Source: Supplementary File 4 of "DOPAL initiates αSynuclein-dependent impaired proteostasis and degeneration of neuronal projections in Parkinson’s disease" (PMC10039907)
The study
The authors ask how DOPAL, a reactive dopamine metabolite, acts on the presynaptic protein alpha-synuclein and on neurons. Here they use cultured rat cortical neurons expressing alpha-synuclein fused to a TimeSTAMP-YFP-miniSOG tag. A 4 h pulse of the drug BILN-2061 makes only the alpha-synuclein produced during the pulse fluorescent; the drug is then washed out and the neurons are filmed live.

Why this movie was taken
It belongs to a pair filmed in nocodazole (5 µg/ml), which disrupts microtubules and so removes axonal transport as a confounding factor. From the file order this is most likely the nocodazole-only control, without 100 µM DOPAL, but no label confirms it. Green is YFP, the pulse-labelled alpha-synuclein; the paper measures it in the cell body and in peripheral puncta taken as synapses. Single panel, confocal z-stacks (1 µm steps) every 30 min; the printed clock runs from 0 to about 18.5 h. The coloured bar at lower right marks time, not intensity. No scale bar.

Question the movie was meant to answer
What happens over time to the labelled alpha-synuclein in the cell body and in the peripheral puncta when microtubule transport is disrupted?

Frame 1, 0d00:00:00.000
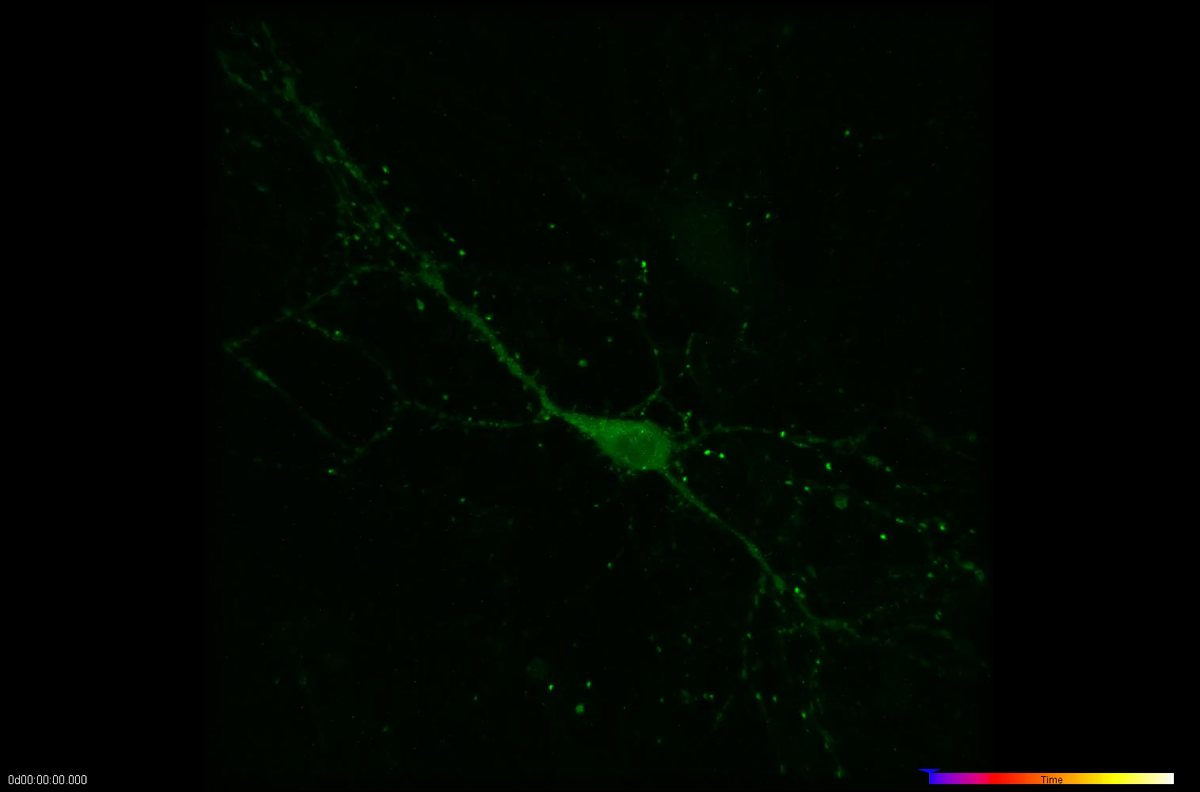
The labelled neuron looks pyramidal, with a tapering cell body, a thick apical-like dendrite bearing short side protrusions that are probably spines, a thinner opposite dendrite and many fine branches, and it still appears structurally intact. Alpha-synuclein is made mainly in the cell body. Known work describes it as largely soluble, binding curved synaptic vesicle membranes and concentrating in presynaptic boutons, which it reaches mostly by slow axonal transport. The tag's protease normally cuts itself out and prevents YFP from forming; BILN-2061 blocks that cut, so YFP marks one four-hour cohort of protein. If drug washout is complete, that cohort should only move, spread or be degraded.

At the start, the cohort already occupies both compartments. It fills the cell body and dendrites smoothly, as soluble protein would, and is somewhat weaker over a rounded region that is probably the nucleus. Small bright grains in the cell body could be vesicle-bound or organelle-associated protein. Compact puncta, many brighter than the cell body, lie along thin processes and are probably boutons, although no synaptic marker confirms this and some along the dendrites could be spine heads. A much fainter rounded haze above the cell body is probably a second, weakly labelled neuron, so some puncta may belong to other cells.

With nocodazole depolymerising labile microtubules, resupply of the puncta should fall, although diffusion and drug-resistant microtubules may persist. The film therefore tests how well each pool retains its protein.

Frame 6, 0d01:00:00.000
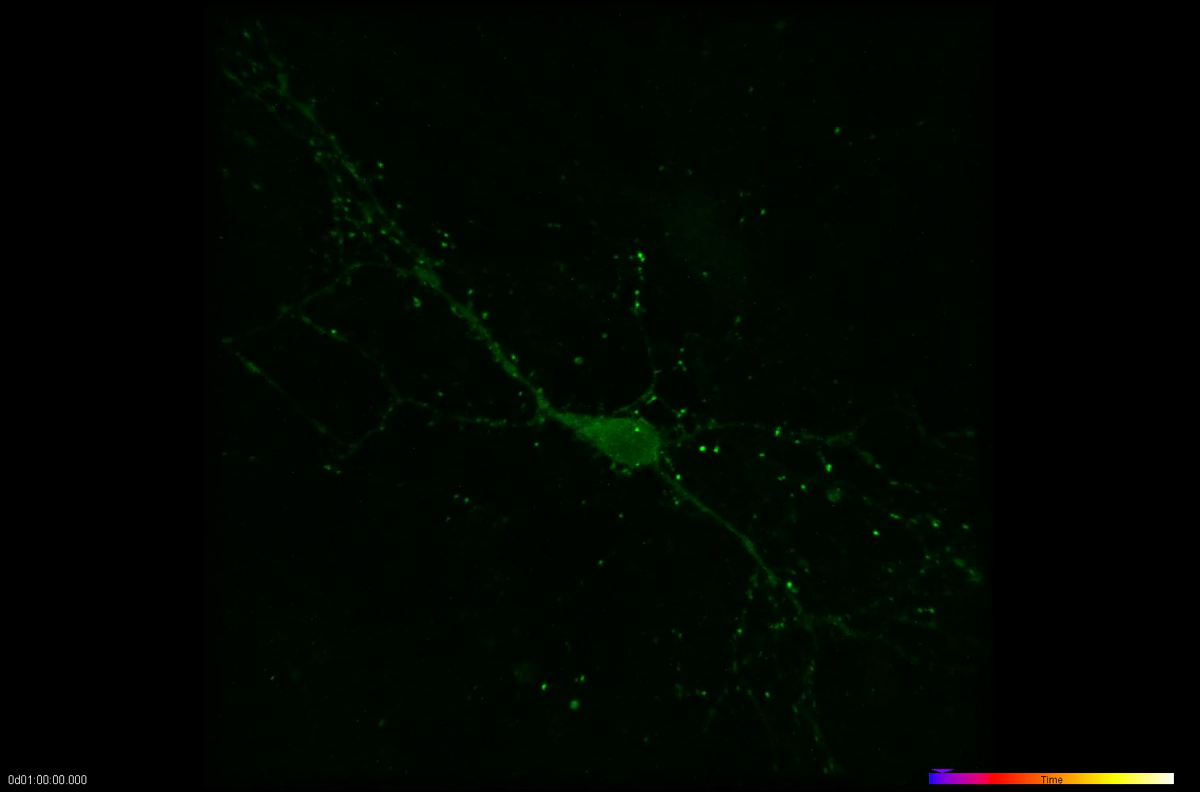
The neuron keeps most of its pulse-labelled alpha-synuclein over this first hour, but the diffuse pool is already shrinking: the cell body has lost almost a fifth of its signal, while the brightest puncta have lost nothing measurable. The bright pair beside the cell body and the large punctum on the lower dendrite stay put and hold their protein, perhaps through vesicle binding. A thin branch above the cell body, first seen as a nearly continuous strand, now shows mainly as separate beads, and the rising branch beside it carries a clearer row of puncta. Soluble protein may be draining from the thin shafts while swellings retain it, or nocodazole may be starting to make the neurites varicose; a small focus change could contribute.

In the cell body, one existing grain has brightened in place, which suggests local accumulation, although in a z-stack view it could be a bouton lying on the surface. The dimmer nuclear region is less distinct, probably because of focus or partial nuclear entry. The main dendrites remain continuous, with no sign of collapse, but short protrusions are beginning to stand out on the underside of the cell body.

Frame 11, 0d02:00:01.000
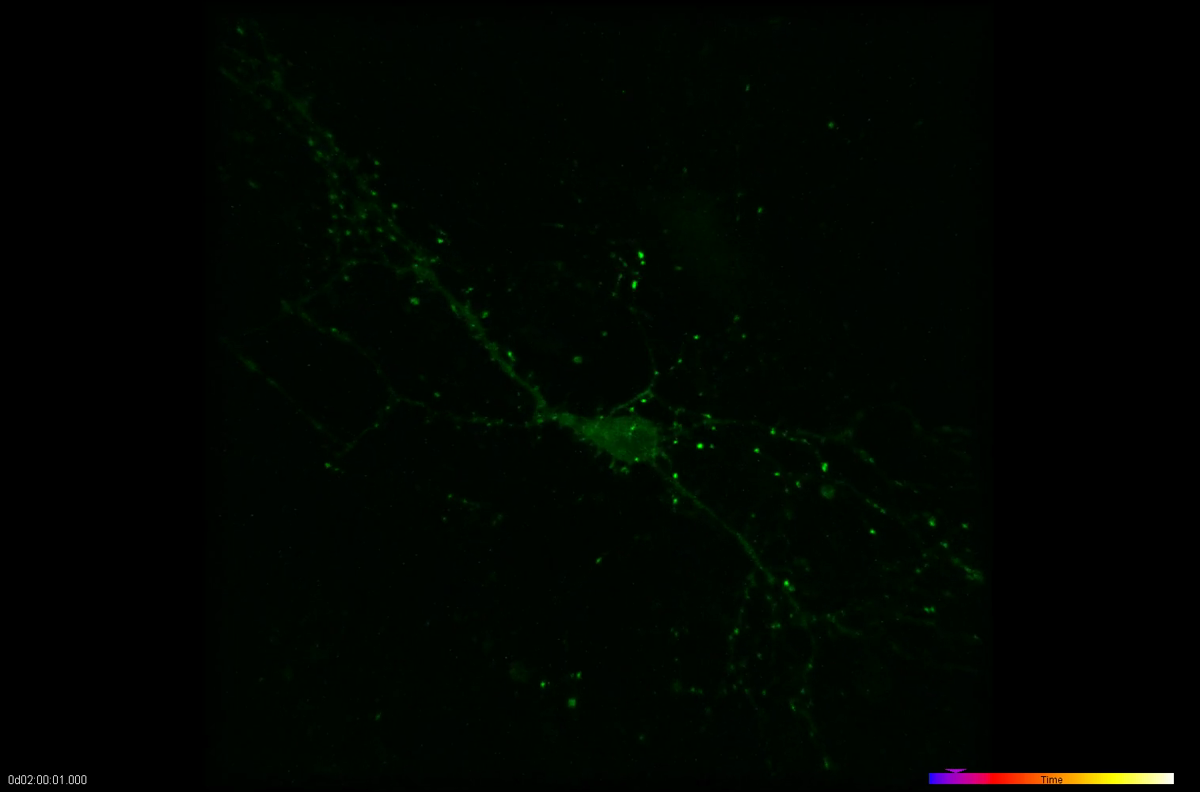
The diffuse pool of pulse-labelled alpha-synuclein is falling faster than the brightest puncta. The cell body is down to a little under 60% of its starting signal and both main dendrites dim with it, while the brightest puncta are undiminished. They are a minority, however: about a quarter of the initially clear puncta have already been lost. Uniform bleaching would not readily produce this difference. In mouse cortex, synuclein in boutons exchanges with a half-time of about 2 minutes, but the brightest terminals hold a large fraction that barely exchanges (PMC2868057). Ordinary boutons should therefore follow the soluble pool down, and the bright ones probably hold such an immobile fraction.

Not every bright punctum holds its protein: the other member of the pair beside the cell body has faded markedly, so my earlier reading of both as stable holds only for the first hour. Conversely, a punctum beside the base of the lower dendrite, faint at first, is several times brighter, so local gathering continues in nocodazole, unless it has moved into focus. Beads on the rising branch have also shifted and regrouped. The bright cell-body grain has weakened, arguing against steady accumulation there.

The base of the apical-like dendrite has narrowed beside a small swelling, and the lower margin of the cell body now carries several short spikes, perhaps because microtubule loss lets actomyosin tension reshape it.

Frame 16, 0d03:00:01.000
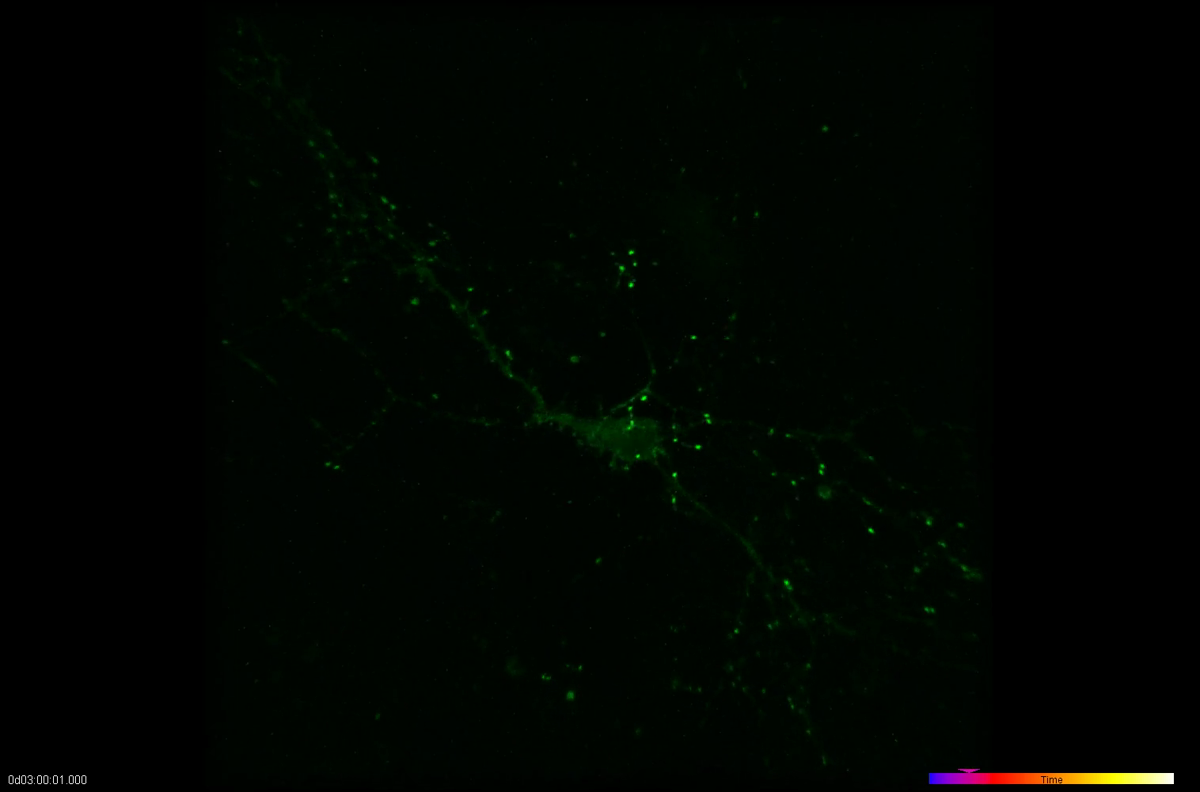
The neuron keeps losing its diffuse alpha-synuclein, with the cell body now near 40% of its starting signal, while a minority of puncta still hold theirs. The far apical-like dendrite and lower dendrite dim further, but the two puncta beside the lower dendrite's base stay bright and in place, both brighter than at the start. This supports a mobile soluble pool and a better-retained one at selected sites, although clearance, spread and focus cannot be separated here.

Puncta are also remodelling locally. The cluster above the cell body, previously dominated by two large spots, resolves into several smaller ones, and a spot on the far side of the cell body from the apical-like dendrite becomes a clear pair. Perhaps vesicle clusters are dividing or axonal varicosities are rearranging, with short-range movement surviving nocodazole.

The grains over the cell body now align with a punctum just above it, so I would now read them as probable boutons on a crossing axon rather than somatic accumulations.

The spikes on the cell body's margin persist and its outline remains ragged. Microtubule loss frees GEF-H1 to activate RhoA and actomyosin in other cells (PMC7399486), which may explain this reshaping; the spikes could also be fibres left as the margin draws back.

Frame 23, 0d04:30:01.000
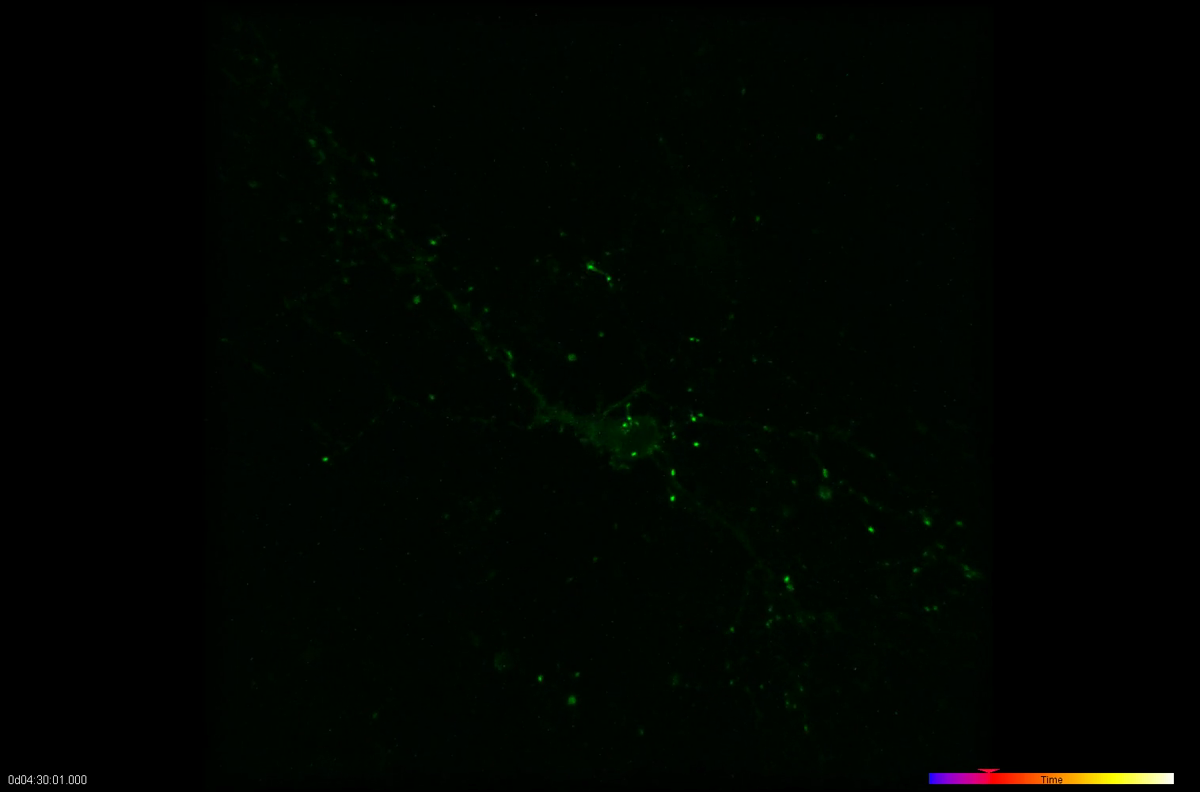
The neuron keeps clearing its diffuse alpha-synuclein: the cell body is down to about a quarter of its starting signal, its nuclear area shows again as a paler centre, and the lower dendrite is faint but still continuous. The two puncta beside that dendrite's base remain bright and in place, the lower one at its highest level so far, so retention, and even local gain, occurs at selected sites. Retention is far from universal, though. The bright punctum beside the branch above the cell body is gone by 3.5 h, and more than half of the initially clear puncta have now faded, either by releasing protein or by moving out of focus.

The puncta that persist keep reorganising. The cluster above the cell body gathers into a close pair by 4 h, then becomes two spots joined by a thin strand and displaced sideways, which corrects my suggestion that it was simply dividing. Elsewhere a single punctum becomes two. Whole varicosities moving on a flexible axon, perhaps driven by actin, would explain this without long-range microtubule transport.

The thin process rising from that branch is now only a trace, so it has more probably emptied than retracted.

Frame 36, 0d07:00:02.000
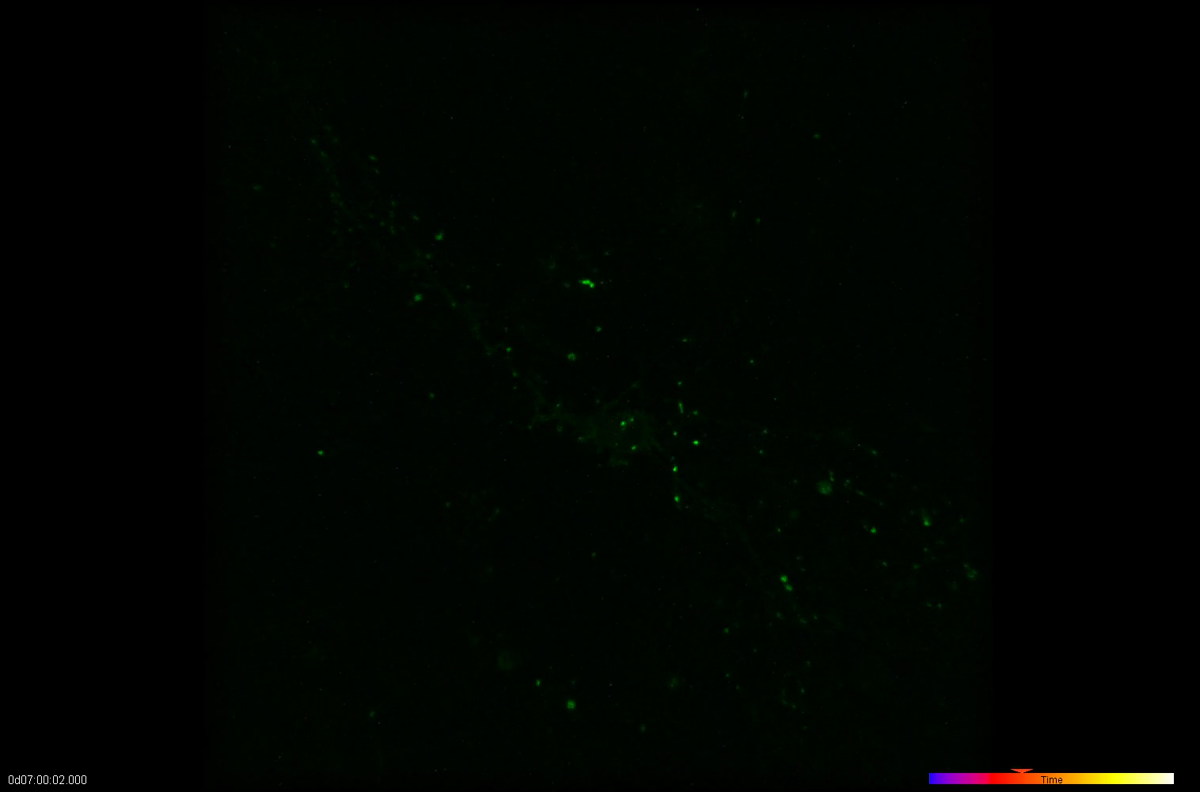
The neuron has now lost most of its diffuse alpha-synuclein cohort, so what remains is mainly the fraction held in puncta. The cell body and apical-like dendrite go on fading at much the same fractional rate as before, halving about every 2.5 h, so the cell body is at about an eighth of its starting signal. By 7 h the dendrite is broken into faint stretches and the branch above the cell body is barely traceable. Steady proportional loss fits first-order clearance or dispersal, with no sudden event. Because the soluble protein was what outlined these processes, their fading need not mean retraction.

The spots over the cell body stay bright while the cytoplasm beneath them empties, strengthening their reading as boutons on a crossing axon. Similarly, the two retained puncta by the lower dendrite line up with a row passing beside the cell body, so I would now assign them to a passing axon, not the dendrite. Even they have begun to dim, and only about a quarter of the initially clear puncta remain, so most puncta followed the soluble pool with a delay, with some bleaching possible.

The strand-linked pair above the cell body draws into one compact body and drifts toward the cell body, perhaps as actomyosin shortens a varicose segment.

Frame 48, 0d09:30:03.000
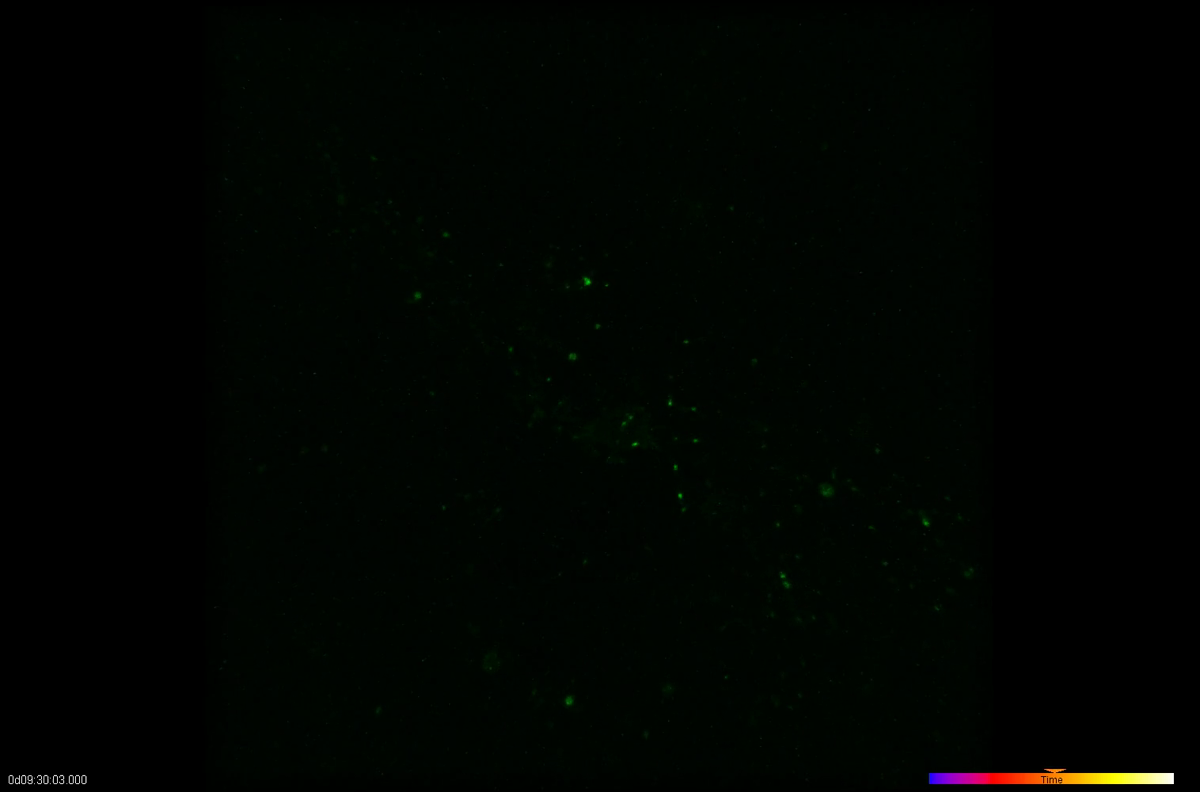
The neuron's soluble alpha-synuclein cohort is now nearly exhausted, at about 7% of its starting level in the cell body, and the pool in the puncta is visibly declining too. The cell body fades to a faint haze and the apical-like dendrite can no longer be followed. The brightest bouton-like spot beside the cell body persists but weakens steadily, as slow release or turnover would predict, so puncta delay loss rather than trap protein permanently. An isolated distal punctum behaves differently: it holds its signal until 8 h and is gone by 9 h, too abruptly for slow exchange, so it has probably moved out of focus, been displaced or released its contents at once.

The loss is uneven. Of the spots over the cell body, one dims while its lower neighbour brightens late, so they do not all simply "stay bright" as I noted; local redistribution or focus could explain this. On the passing axon, an elongated punctum becomes compact and shifts toward the cell body, and the lowest punctum gains a distinct companion. The cluster above the cell body reopens into two spots and tightens again, so its earlier compaction was reversible, consistent with a flexible axon or actin-driven remodelling in nocodazole.

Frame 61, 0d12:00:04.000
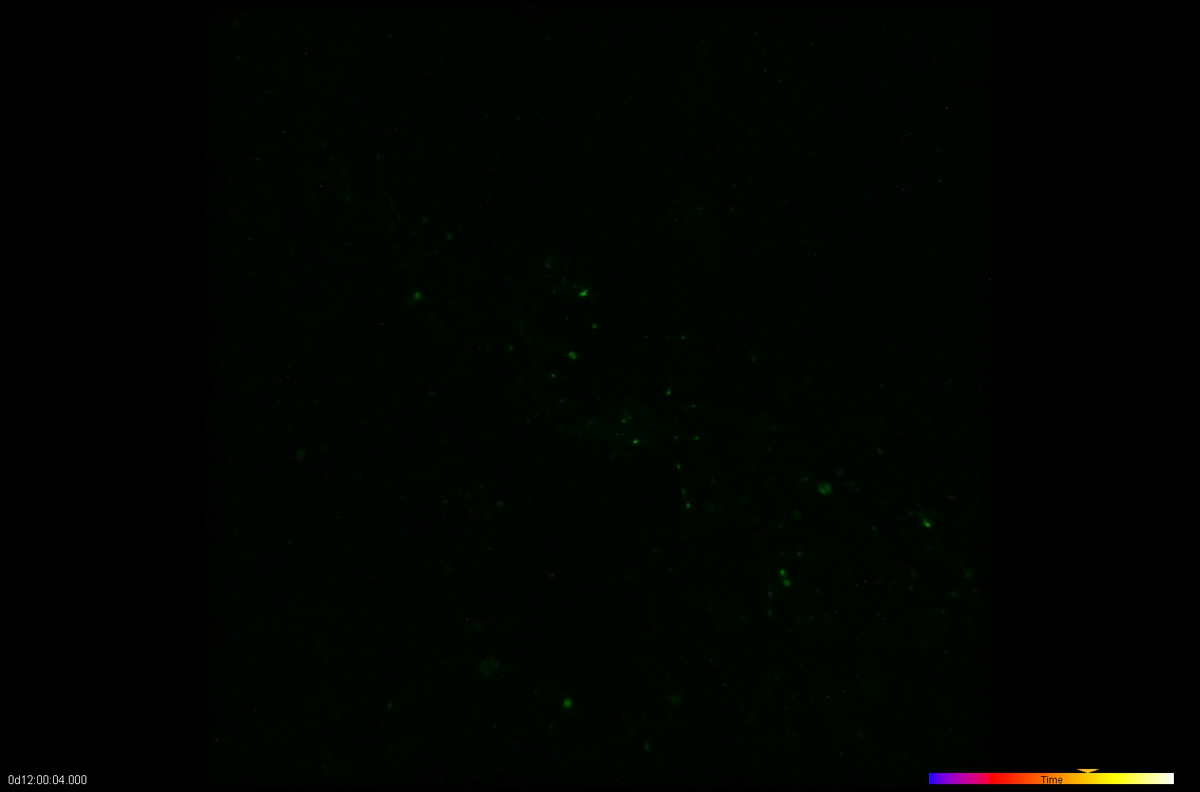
The neuron has almost emptied its cell body of pulse-labelled alpha-synuclein, leaving only a trace of haze, while a shrinking set of puncta holds most of what remains. Loss from these puncta is slow and uneven: the lower spot over the cell body stays bright, but its upper neighbours weaken. Soluble protein has probably been cleared or dispersed, leaving the better-held fraction, with bleaching still possible.

On the passing axon, the bright second-lowest punctum fades as its lowest neighbour comes to outshine it, gradually from about 10.5 h. The neighbour gains only a small part of what the other loses, so transfer between adjacent varicosities can explain little of it; most of the protein has left, been degraded or gone out of focus. The lower puncta of that row also shift sideways together, as expected if they share one flexible axon.

The cluster above the cell body stretches by 10.5–11 h, then compacts and moves closer to the cell body. A larger, two-lobed body between it and the cell body has kept nearly the same signal since the first hours, unlike any soluble or bouton-like pool here, so it may be a stable deposit or autofluorescent debris rather than a bouton.

